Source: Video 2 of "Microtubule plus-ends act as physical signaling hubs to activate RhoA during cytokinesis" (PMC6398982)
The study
The authors film dividing Drosophila S2 cells by live-cell TIRF microscopy, which shows only the region close to the coverslip, to follow where regulators of cytokinesis are found over time. Cells are flattened on concanavalin A-coated glass.

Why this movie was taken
It is part of the basic description of MKLP1 (Pavarotti in flies), the kinesin-6 subunit of the centralspindlin complex. The cell expresses Dm MKLP1-EGFP in addition to its own MKLP1, and Tag-RFP-T-α-tubulin to mark microtubules; no drug or RNAi is described for this movie. Layout: top left, microtubules (label MT, grey); top right, MKLP1-EGFP (grey); bottom left, merge (microtubules red, MKLP1 green); bottom right, clock (min:s), running from 00:00 to 16:15. Frames were taken about every 10 s. Scale bar 5 µm. Whether 00:00 is anaphase onset in this movie is not stated. Neighbouring cells are also visible in the microtubule channel.

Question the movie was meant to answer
Where is MKLP1 relative to the microtubules as the cell divides, and does its distribution change over time?

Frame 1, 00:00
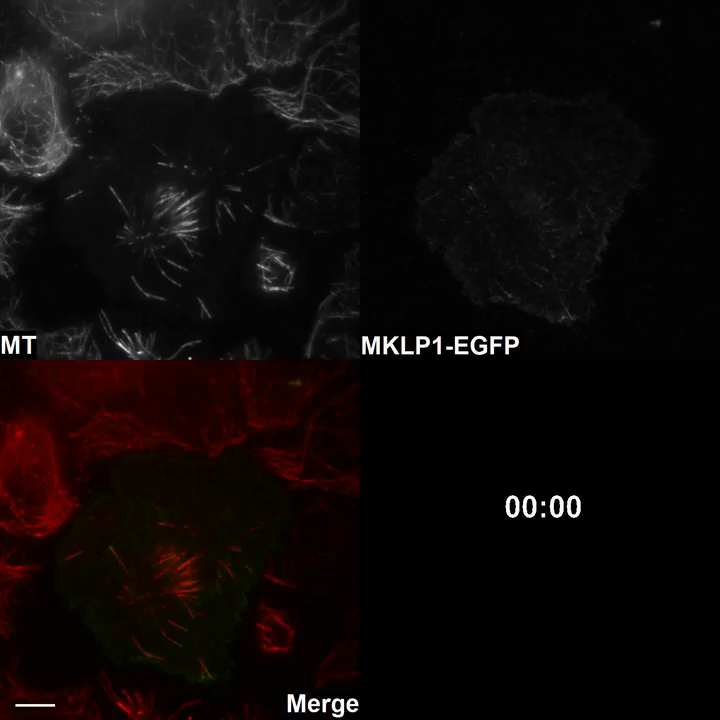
Centralspindlin, a complex of the kinesin-6 MKLP1 and a RacGAP, links the anaphase spindle to the cleavage furrow. Known from other work, the fly complex walks toward microtubule plus ends, and MKLP1 needs its RacGAP partner to do so, though not to bundle microtubules (PMC4838857). Once Cdk1 activity falls after anaphase onset, the complex clusters and bundles antiparallel midzone microtubules. Its RacGAP subunit engages the RhoGEF Pebble (Ect2), which activates Rho and so builds the actomyosin ring. Astral microtubules that reach the equatorial cortex could deliver the same signal, and TIRF on a flattened cell views that cortex directly; the movie asks which microtubules MKLP1 occupies, and when.

Here the cell is in mitosis, probably metaphase or very early anaphase. Bright spindle fibres fan out from one pole toward a point ringed by short, sparse microtubules, probably the second pole, which is only weakly in view. This differs from the long, dense interphase arrays of the neighbours; only the parts near the glass are visible and chromosomes are unmarked, so the stage is uncertain. MKLP1-EGFP is dim and spread over the whole basal footprint, with faint streaks and specks, a few lying along microtubules or near their outer ends. No equatorial band has formed and the outline shows no furrow. MKLP1 is also diffuse in metaphase in other S2 cells (PMC4838857), consistent with mitotic kinase inhibition still holding it back.

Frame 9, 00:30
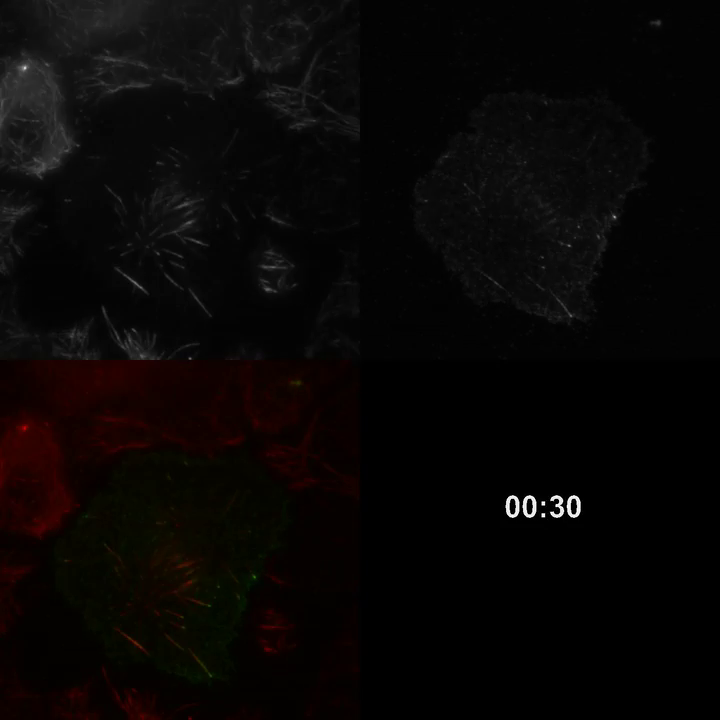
MKLP1 is beginning to load onto astral microtubules, and some of it is collecting at their outer ends. Over these 30 s, two long microtubules reaching toward one side of the cell became outlined by MKLP1-EGFP along much of their visible length, one ending in a brighter spot at the cell margin. Small MKLP1 dots also sit at the outer ends of several shorter fibres, and a bright spot that appeared at a nearby edge has persisted. Since these microtubules radiate from the spindle, their outer ends are probably plus ends, as expected for a kinesin-6 walking outward or being retained there.

The change fits the start of release from Cdk1 inhibition around anaphase onset, though no chromosome marker confirms this. The astral microtubules show longer stretches near the glass, through growth or closer contact with the cortex. Tubulin dims in neighbouring cells too, so it does not indicate spindle disassembly. There is still no equatorial band or furrow.

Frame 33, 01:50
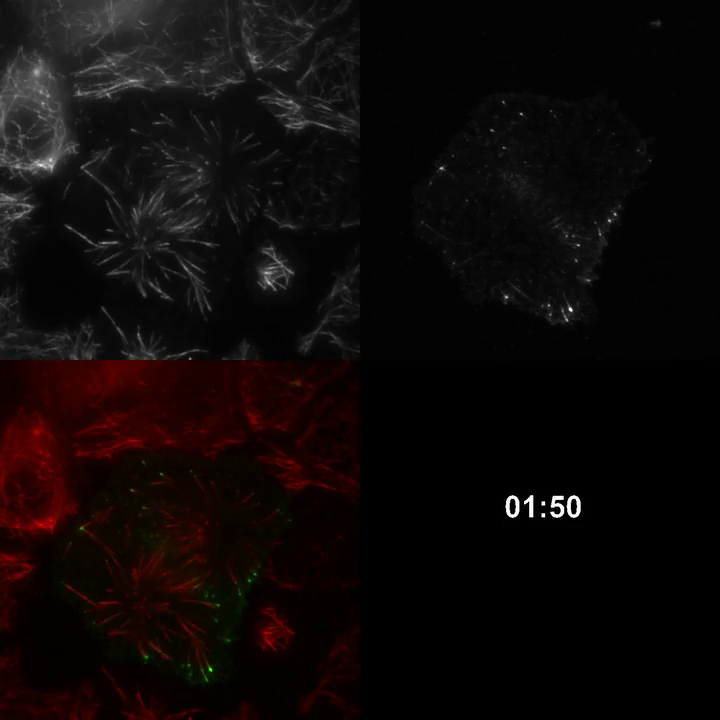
MKLP1 has shifted from lining a few microtubules to concentrating at the tips of many, as two astral arrays spread along the basal cortex and move apart. The second aster, barely visible before, now radiates beside the first. Their centres separate from roughly 12 µm to about 14 to 15 µm, probably spindle elongation, which would place the cell in anaphase; asters settling closer to the glass could add to the change. Tubulin brightness rises and falls in the neighbours too, so brightness alone is not evidence of growth.

MKLP1 spots brightened first at the margin near the first aster, where small tufts of microtubules end, then along one side and at the opposite edge. Many cap outward-pointing microtubules, while the long streaks have largely gone. This polarity supports plus-end accumulation, by motor walking or by recruitment to growing tips, probably as mitotic inhibition eases. Tips facing the poles as well as the equator carry MKLP1, so cortical delivery is not yet spatially selective. A faint haze between the asters may be early midzone MKLP1 at the edge of TIRF depth. The cell has not furrowed.

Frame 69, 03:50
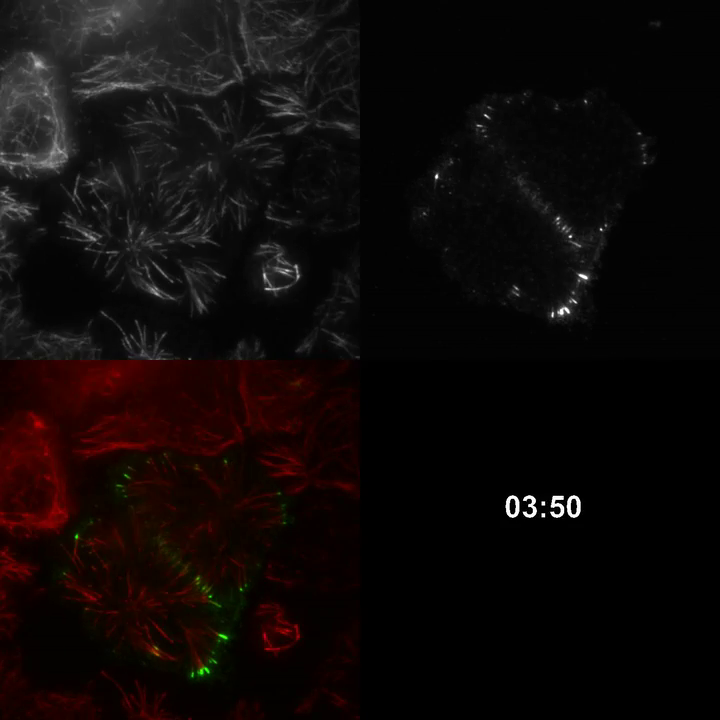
MKLP1 is now being sorted to the equator. The haze between the asters has condensed into a narrow band crossing most of the basal cortex, which supports the earlier guess that it was forming midzone. The band built up gradually: streaks near one flank brightened first, and by about 02:50 a line linked them to the central haze. It now consists of short parallel MKLP1 segments, roughly perpendicular to the equator, where the two arrays meet. Probably, plus ends from opposite poles overlap there and clustered centralspindlin bundles and holds them, as known from other midzones. Some segments may instead cap single plus ends, since opposing overlap is not resolved.

The brightest caps lie on the first aster's flank, on a brush of microtubules that became distinct by about 02:30. Its fibres splay outward from a point well away from the pole, and by 03:50 no visible fibre joins that point to the aster. Other cells in this study have such satellite brushes, which converge higher in the cell; this one may be the same. Caps also persist away from the equator, while the margin behind the first aster stays sparse, so equatorial bias is emerging but incomplete. No clear furrow is visible.

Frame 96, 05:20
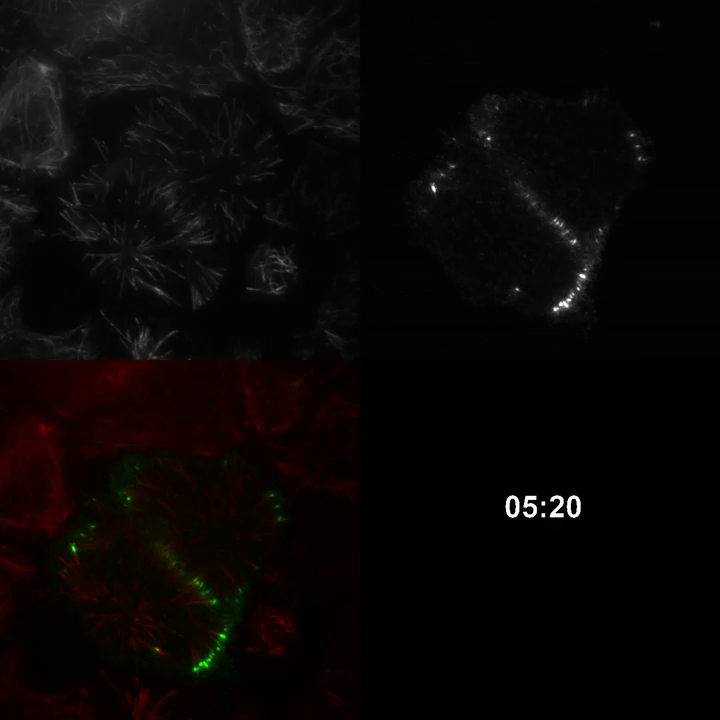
MKLP1 sorting toward the equator continues, and microtubule tips facing the equatorial cortex are becoming its main sites. The midzone band has grown brighter and more continuous, while the caps on the flank brush have filled into a nearly unbroken arc of short MKLP1 dashes, one on each splayed fibre end. Between the arc and a short row of dots on the second aster's side lies a diffuse MKLP1 patch without visible microtubules, perhaps centralspindlin on the membrane. Known from worms, Rho activation by Ect2 requires the RacGAP at the plasma membrane (PMC4552957), so this may be where tips hand over the signal.

The opposite end of the equator is filling too. On the first aster's flank a row of tips brightens, and on the second aster's flank the separate caps give way to a similar diffuse patch with few bright tips. Caps along the outer margins fade, but a cluster at the second aster's far margin and a spot on the first aster's far side persist, so polar loss is partial. Probably, clustering and locally active mitotic kinases favour equatorial tips; exchange between sites is not resolved. The shared tubulin dimming does not report disassembly here. Convincing furrow ingression is still absent.

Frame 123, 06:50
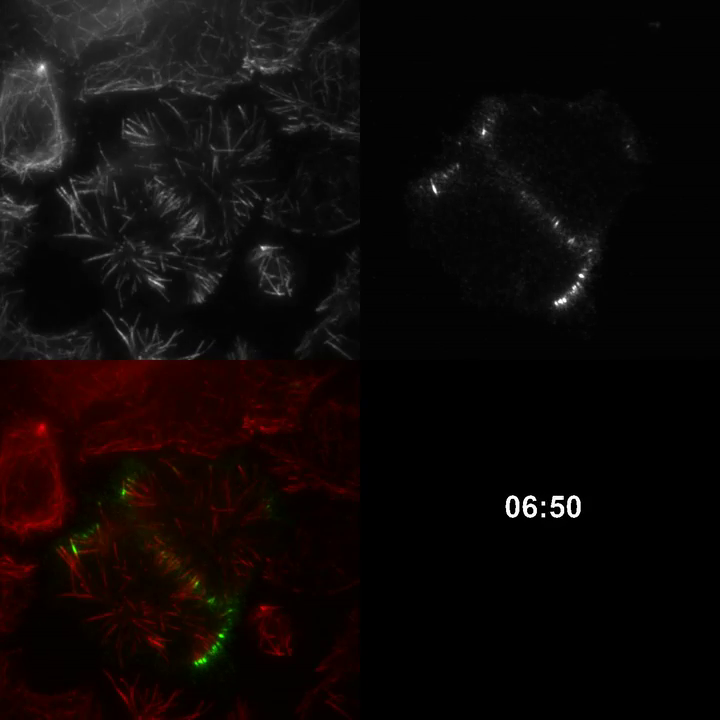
MKLP1 is completing its shift to the equator, with the polar sites losing out. The dots on the second aster's far margin lose most of their MKLP1 within about a minute (05:40 to 06:40) and leave a faint remnant, and the isolated spot on the first aster's far side disappears, while the arc on the flank brush persists almost undimmed. At the band's opposite end, the row of tips on the first aster's flank has become brighter and more continuous, and a spot facing it on the second aster has brightened late. Each lies on its own small splayed bundle of microtubules, much like the brush under the arc, so the strongest cortical sites are tip bundles rather than scattered single astral ends.

The midzone band now reaches further toward that end, although some of its bright dashes have dimmed. Short parallel microtubules stand out along it more than before relative to the asters, consistent with bundling or closer contact with the glass. Probably, equatorial tips retain MKLP1 through clustering and local signalling, so each cortical flank could activate Rho through Pebble. The arc lies slightly further inside the margin than when it formed, but a furrow is not yet convincing.

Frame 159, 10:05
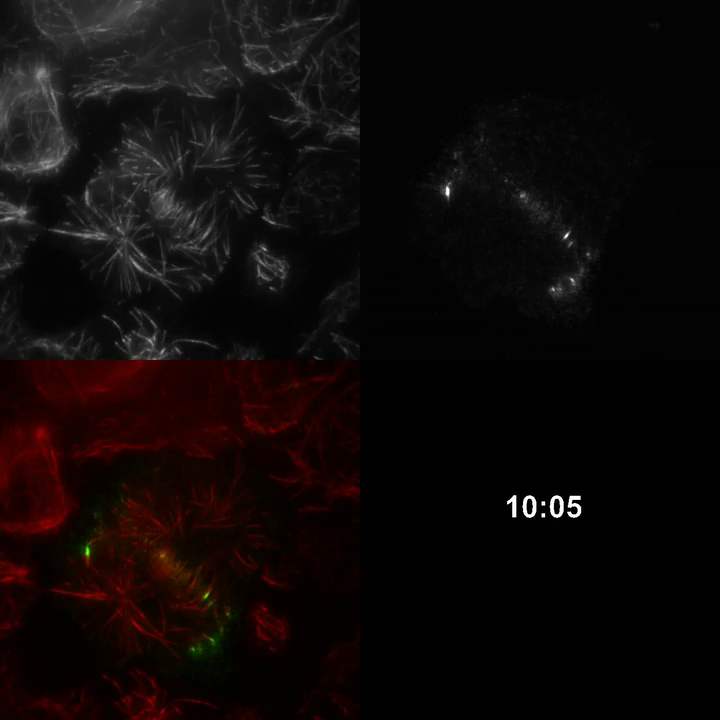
MKLP1 is now leaving many of the equatorial tips too, while the midzone gains it, so the retention proposed at 06:50 was temporary. The cortical arc dims steadily and has lost about a third of its signal by 08:10. Filming then pauses from 08:20 to 09:45, so the rest of the change is seen only as before and after. After the pause the brush under the arc has disappeared, and a diffuse MKLP1 patch with a few dots remains where little tubulin is visible. The second aster's spot and polar remnant are gone, and the first aster's row is reduced to one bright cluster, further inward. The midzone carries more MKLP1 than before, as a haze and a bright streak over denser parallel microtubules, probably bundled overlaps.

Loss of the brush could explain part of the arc's loss, but MKLP1 was already declining while the fibres were present. The first aster looks fuller even relative to neighbouring cells, so tubulin is not lost generally. Centralspindlin may be releasing from tips to the membrane or to the midzone, or rising beyond TIRF depth; the midzone gain argues against bleaching. The flank sites lie closer together, but no clear furrow shows.

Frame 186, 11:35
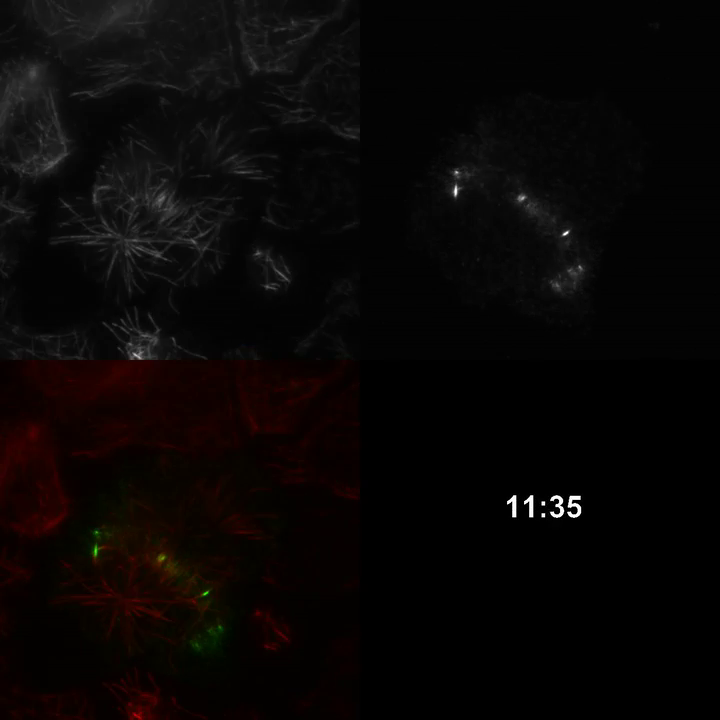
The equatorial domain is drawing inward at both ends, probably as contraction of the ring begins to pull the flanks in. The bright MKLP1 cluster on the first aster's flank moves steadily toward the cell interior, and nearby curved microtubules shift with it. At the opposite end, the dots in the cortical patch beside the band close up into a more compact, hazier group, its outermost ones lost. Because both ends move toward each other, early furrow ingression is more likely than drift of the whole cell, although the membrane is unlabelled and microtubule bending could contribute.

MKLP1 also reloads locally: a second spot appears beside the first cluster around 11:05 and brightens by 11:35, and a focus strengthens within the midzone over a compact bundle of parallel microtubules. The depletion noted at 10:05 was therefore selective, leaving a few equatorial clusters that probably keep recruiting centralspindlin. The tubulin dimming is shared by the neighbours, so it does not show aster disassembly.

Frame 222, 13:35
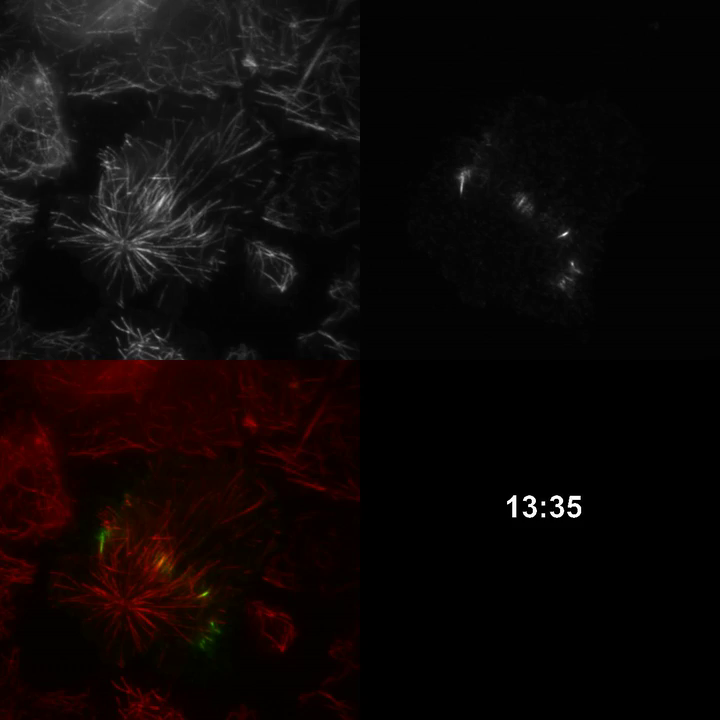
MKLP1 is consolidating into a few tight equatorial sites rather than spreading to new ones. On the first aster's flank, the two spots merge by about 12:55 into one streak at the ends of microtubules. In the midzone, the hazy band contracts to a compact set of short parallel MKLP1 segments over a dense microtubule bundle, while the neighbouring bright streak stays put. Probably, centralspindlin clustering gathers overlapping plus ends into fewer, thicker bundles; ring contraction could also press them together.

The patch at the opposite end resolves into a few short dashes along a narrower strip, with sparse microtubules beneath much of it, so much of this MKLP1 is probably on the cortex or membrane. Neither end makes net progress: the flank sites stay about 18 µm apart throughout, so the inward movement noted at 11:35 has paused and ingression remains tentative. Faint MKLP1 dots also reappear along the second aster's adjacent margin from about 12:35, near microtubule ends, so tip loading there has not stopped entirely. Tubulin flickers in all cells together, so its brightening is not evidence of assembly.

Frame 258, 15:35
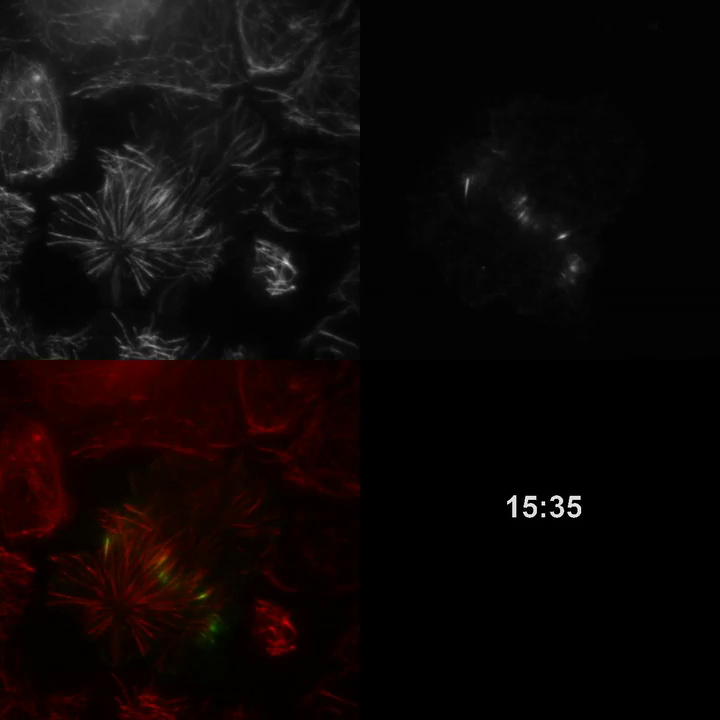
MKLP1 is settling into a sparse row of equatorial sites while the midzone cluster reorganises. From about 14:35, the compact midzone group gains a hazier focus on the side facing the neighbouring streak. By 15:35 it has become several short segments strung toward that streak, so the consolidation seen at 13:35 was not a final state. Fresh recruitment, bundles sliding or overlaps settling closer to the glass could each explain this.

The flank sites draw together again, from about 18 to 17 µm apart. Most of this is on the first aster's flank, where the outer part of the MKLP1 cluster fades and leaves one thin streak along a microtubule end, so selective loss explains some of the shift. The opposite patch becomes a compact haze and loses its outermost signal, advancing only a little. Slow contraction remains plausible, though no deep furrow is evident.

The first aster's microtubules strengthen relative to neighbouring cells, while the second's stay about level, so the growing imbalance does not show that the second aster is disassembling. Equatorial MKLP1 persists on both sides, suggesting that local bundling or cortical attachment holds it.

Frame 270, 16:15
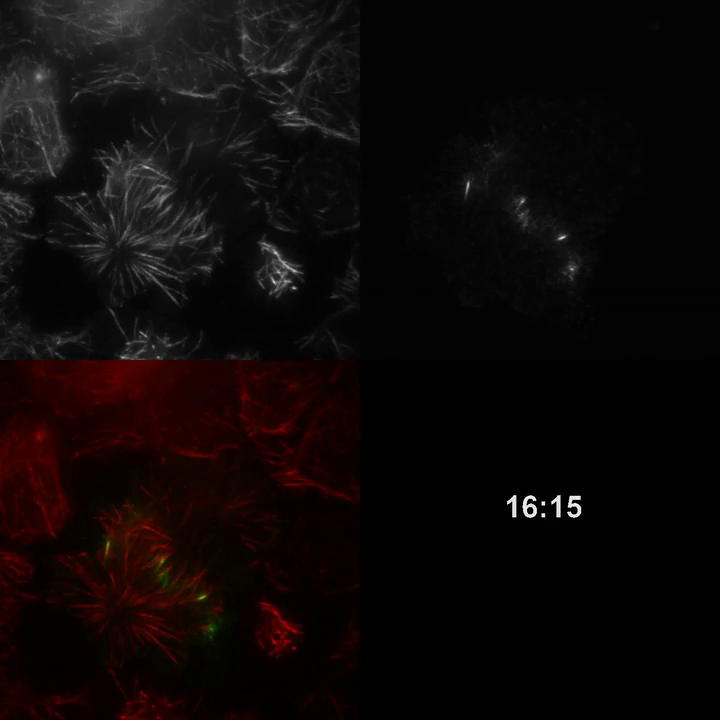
MKLP1 holds its equatorial sites while the microtubules around them keep remodelling. Over these 40 s, the streak on the first aster's flank, the midzone segments, the neighbouring streak and the opposite patch barely move. The patch looks slightly more compact, and faint MKLP1 specks gather near microtubule ends just beyond the flank streak, perhaps weak new tip loading or cortical centralspindlin. Meanwhile, the first aster's equator-facing microtubules become more curved and separate, and the dense midzone bundle stands out less. Tubulin sharpens in neighbours too, so part of this may be focus. Stable MKLP1 amid changing microtubules supports local retention, probably by clustering and bundling or membrane attachment.

Neither flank advances in these last seconds. Over the whole movie, however, the outer equatorial sites came together from about 22 µm apart at 05:10 to 17 µm, from both ends, while the basal footprint kept most of its outline. That fits slow contraction pulling on the equatorial cortex inside an adherent margin, but selective loss of the outermost sites contributes and no clear furrow is seen. MKLP1 moved from widespread tips, polar and equatorial, to a few equatorial tips, midzone bundles and a cortical patch.

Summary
Centralspindlin moves through the dividing cell by using microtubule plus ends as loading sites and then keeping only some of them. At 00:00 MKLP1 is dim and spread over the basal cortex. By 00:30 it lines a few astral microtubules, and by 01:50, as the asters separate, it caps the outer ends of many, facing poles and equator alike, probably as Cdk1 inhibition eases after anaphase onset. By 03:50 a midzone band of short parallel segments has formed where the two arrays meet, and the brightest caps sit on a splayed brush of microtubules beside the equator. Polar caps then fade, while the brush tips fill into a cortical arc (05:20 to 06:50). From about 07:40 this arc dims; across an unfilmed pause (08:20 to 09:45) its brush disappears and the midzone gains MKLP1. What remains is a few equatorial tip clusters, midzone bundles and a cortical patch with sparse microtubules, which persist to 16:15. Clustering, bundling and local kinase or Rho signalling probably select these sites. The outer equatorial sites draw together from about 22 to 17 µm between 05:10 and the end, but no clear furrow forms.

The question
MKLP1 sits mainly at the outer, probably plus, ends of astral and brush microtubules and along short parallel midzone microtubules, and its distribution changes strongly. It goes from diffuse (00:00), to polar and equatorial tips (01:50, 03:50), to mostly equatorial tips and midzone (06:50), to a few equatorial clusters and a cortical patch (13:35, 16:15). The movie answers both halves clearly for this one cell and for the region near the glass. It answers only partly how the change happens: individual motors, microtubule polarity and exchange between sites are not resolved, MKLP1 leaving TIRF depth looks like loss, and 85 s around the main tip loss were not filmed. Timing relative to anaphase onset and furrowing also remains open.

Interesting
Equatorial tips lose MKLP1 after polar ones, as the midzone gains it (06:50 to 09:55). The arc declines before its brush is lost, so tip binding may be a timed state set by kinases, with competition from the midzone; the cause is a guess. In another cell of this study, Aurora B inhibition strips MKLP1 from tips within minutes while the midzone keeps it, and Polo inhibition is reported not to disassemble tips. Following Aurora B activity and MKLP1 exchange (FRAP) in undisturbed cells would show whether falling activity causes the natural loss.

A diffuse MKLP1 patch lies beyond the equatorial tips and outlasts their brush, over sparse visible microtubules (10:05 to 13:35), perhaps centralspindlin handed to the membrane. In worms, the RacGAP must reach the plasma membrane for Ect2 to activate Rho (PMC4552957). Confidence is moderate, since tips just out of focus could look similar. A membrane-binding mutant of the RacGAP, or late microtubule depolymerisation, would test it.

The basal footprint barely narrows although the equatorial sites draw inward. In a sibling movie, myosin gathers in cortical arcs beside tips while the footprint stays round for nearly 10 min, so the adherent outline is a poor readout of contraction. Extra MKLP1 or furrowing above the TIRF zone could also contribute. Rho and myosin reporters, with confocal stacks at different adhesion and expression levels, would separate these.

